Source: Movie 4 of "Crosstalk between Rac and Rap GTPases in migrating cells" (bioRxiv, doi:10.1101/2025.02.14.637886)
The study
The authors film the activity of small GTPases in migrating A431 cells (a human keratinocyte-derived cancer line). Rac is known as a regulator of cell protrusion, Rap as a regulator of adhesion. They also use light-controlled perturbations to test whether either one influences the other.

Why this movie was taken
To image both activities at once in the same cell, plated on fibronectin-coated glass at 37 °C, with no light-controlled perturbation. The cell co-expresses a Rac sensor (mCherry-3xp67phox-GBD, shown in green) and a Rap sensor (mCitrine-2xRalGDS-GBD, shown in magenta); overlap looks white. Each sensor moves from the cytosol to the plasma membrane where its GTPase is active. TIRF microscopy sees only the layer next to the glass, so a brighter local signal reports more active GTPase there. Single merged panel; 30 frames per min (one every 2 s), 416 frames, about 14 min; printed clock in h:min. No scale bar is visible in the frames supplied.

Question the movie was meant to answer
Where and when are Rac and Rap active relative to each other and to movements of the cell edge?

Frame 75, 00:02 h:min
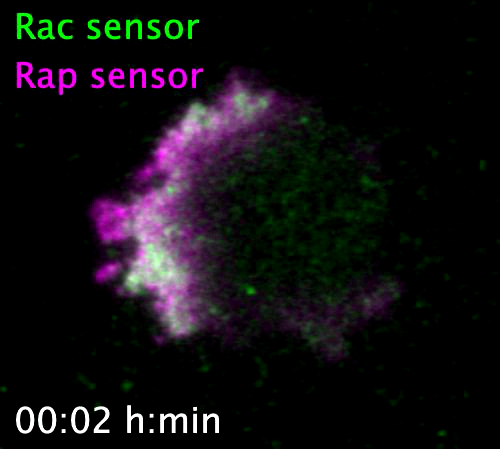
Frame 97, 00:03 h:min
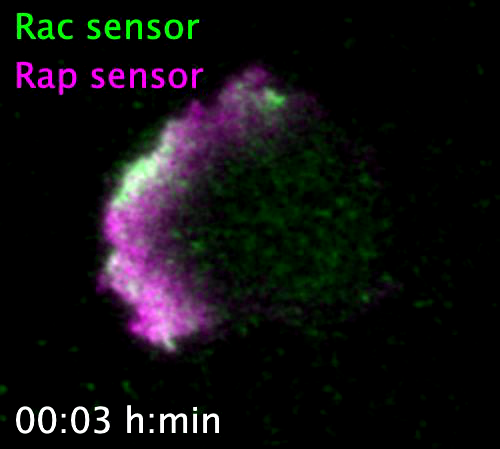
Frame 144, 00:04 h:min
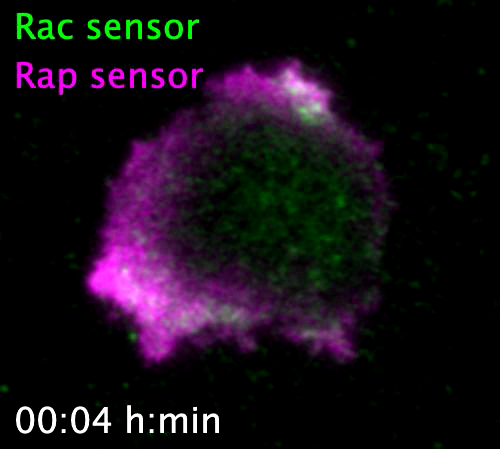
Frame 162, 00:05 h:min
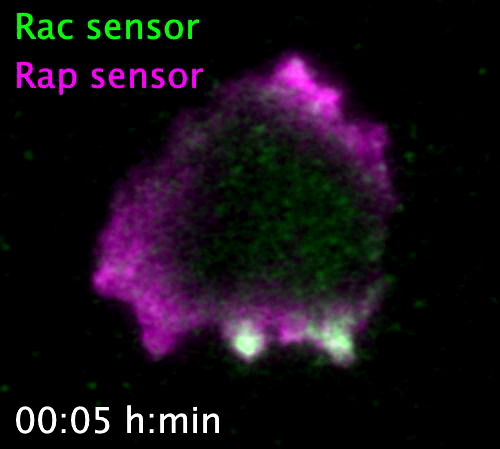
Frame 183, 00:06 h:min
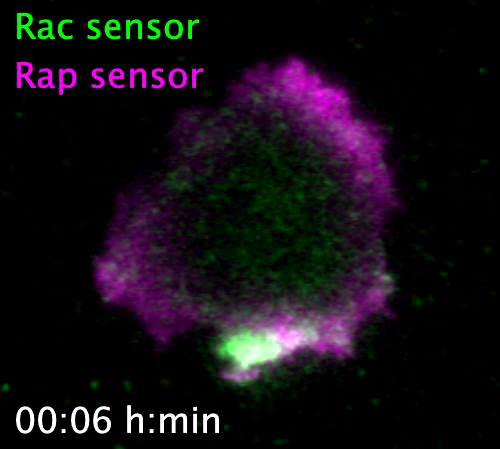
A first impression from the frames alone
New membrane contacts repeatedly land Rap-positive and Rac-poor ahead of Rac-rich edges. Seen: contacts separated from the edge by dark gaps appear strong in Rap sensor but nearly lack Rac sensor, even beside very Rac-rich membrane. Some vanish and return near the same site before the gap fills with Rac-positive membrane. Known: Rac is usually expected to be high in newly protruding membrane and Rap to support integrin activation. Inference: the overhanging ruffle or bleb tip may carry Rap-GTP already, or Rap may be activated within seconds of touching fibronectin, ahead of Rac. Repeated touch-down resembles probing of the substrate.

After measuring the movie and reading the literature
Membrane touching down ahead shows more Rap signal
In one crawling cancer cell, small flaps of membrane that touch the glass ahead of the cell's edge show the signal for active Rap with little for active Rac at three of five places checked, but much other Rap-rich edge of the same cell looks equally low in Rac.

The decisive tests are missing: no movie opened pairs the Rap and Rac sensors with a neutral membrane marker, a side view or another substrate. The cause is therefore untested, and everything below concerns one cell.

The first reader saw islands of membrane ahead of the edge with Rap signal and almost no Rac signal. Three of five named examples are clear. In frames 69-77 patches joined by fine arcs lie left of a Rac-bright edge; at 198-200 a brief spot lies below a strong Rac patch; from about 275 to 291 a hook lies right of another. Two patches read Rap 92, Rac 12 (frame 73) and 89, 26 (frame 199), against adjoining edge at 96/77 and 54/77. The spot at 183 is visible, but its site reads more Rac than Rap, and 219 is a weak attached tag. Repeated frames, fixed channel shift and a general magenta rim do not explain the clear cases.

The contrast means less than it seems. Rap exceeds the adjoining edge in only 16 of 36 detected patch-frames. Among edge pixels of equal Rap, Rac in the first two clear contacts is near the 15th percentile, but in the third near the middle. Some dim Rac-dominant patches also appear ahead of the edge.

The simplest account is an overhanging sheet with Rap already active, visible only where it touches glass. Arcs fit this. Rac below the cell-centre level suggests thinness in 30 of 36 patch-frames, but not at the hook. Activation on touching fibronectin remains possible. Faint Rac haze precedes Rap at both lower sites, which weakens a strict Rap-first reading there.

Does Rac follow? At one of four traced sites, the hook, Rac rises 28 s after Rap, with a Rac-rich neighbour beside it that may have moved in. At the other three Rac comes with the returning or advancing edge.

Rap-bright detached spots occur in two of four other movies: Movie 3 and Movie 6, before illumination too. In Movie 3 the raised sensor-to-volume ratio is not specific to Rap, so unequal detection in thin membrane stays open.

The paper already reports Rap before protrusion without active Rac, citing this movie; Fig. 3a displays the hook unmarked. RIAM-talin-integrin complexes at protrusion tips are related. What remains new is small: some detached touch-downs show the reported pattern.

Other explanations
1. Rap is switched on within seconds by touching fibronectin (about 20%). For: strong Rap within one or two frames. Against: Rap is not generally above the edge. TIRF cannot see Rap before contact and no other substrate was filmed, so not excluded.
2. Contact Rap triggers local Rac (about 15%, compatible with the best explanation). For: C gains Rac 28 s after Rap; the paper shows Rap1a recruitment activates Rac (Fig. 3c-e). Against: 1 of 4 sites traced; there a Rac-rich neighbour adjoins the contact and may simply move in; at A, B183 and B199 Rac comes with the returning or advancing edge.
3. Optical or sensor difference (about 20%): Rac sensor less sensitive in, or excluded from, thin sheets, or different TIRF depth at 514 and 561 nm. For: in Movie 3 the sensor/volume-marker ratio has a median 1.49 times the edge in 7 Rap-panel detections, but also in 2 Ras-panel detections and in a noisy Rac panel, so it is not Rap-specific. Against: the display favours faint Rac (cell centre Rac 19-36, Rap 0-19).
4. Channel delay (under 5% for A and C, which last about 16-30 s; possible for B contacts of 2-6 s; acquisition order not stated).
5. Bleb contact (about 10%; more open at C, where Rac is not below the centre level). Thin arcs argue against at A.
6. Deliberate probing of substrate: repeated touches are seen; purpose is untested.

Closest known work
Nearest: the source preprint 10.1101/2025.02.14.637886 (opened): same movie, Rap before Rac at the edge, Rap activates Rac. What is left as new is only that some detached touch-downs ahead of the edge show this pattern.
PMC4589889 (opened, passages): RIAM-talin-integrin complex at tips of lamellipodia and filopodia ('sticky fingers'), compared with cytoplasm and membrane markers. Same: Rap-effector machinery at leading tips. Differs: in the passages read, no Rap activity or Rac comparison, no detached touch-down.
PMC10724141 (opened, passages): same Rac sensor in A431; Rac tightly coupled to protrusion; no Rap in the passages read.
PMC8942371 (abstract only): Rac1-GTP rises before protrusion and is low at peak edge velocity, so low Rac in fast membrane has precedent.
PMC4179493 (abstract only): fibronectin contact at a protrusion tip activates Rac1.
PMC3675359 (abstract only): Rap-to-Rac link in Dictyostelium.
Six searches showed no paper on Rap-positive, Rac-poor detached contacts.

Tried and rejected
First scan was swamped by cell-centre speckle; the next still caught the clock text, excluded in a check. Trace A2 was off target and stayed at zero, so it is not used. Fixed channel shift and a general Rap-coloured rim rejected; duplicated frames rejected. Movie 2/3 scan in a check mostly caught background or volume-marker areas; a check gave 7 Rap-panel detections (few places; none with more Rap than the edge, and frame 22 with a lower ratio), 2 Ras, 0 control and a noisy Rac panel, so normalisation is unsettled. Rejected: contacts generally richer in Rap than the edge (16 of 36); the example at 183 as shown Rac-poor; 219 as a detached contact.

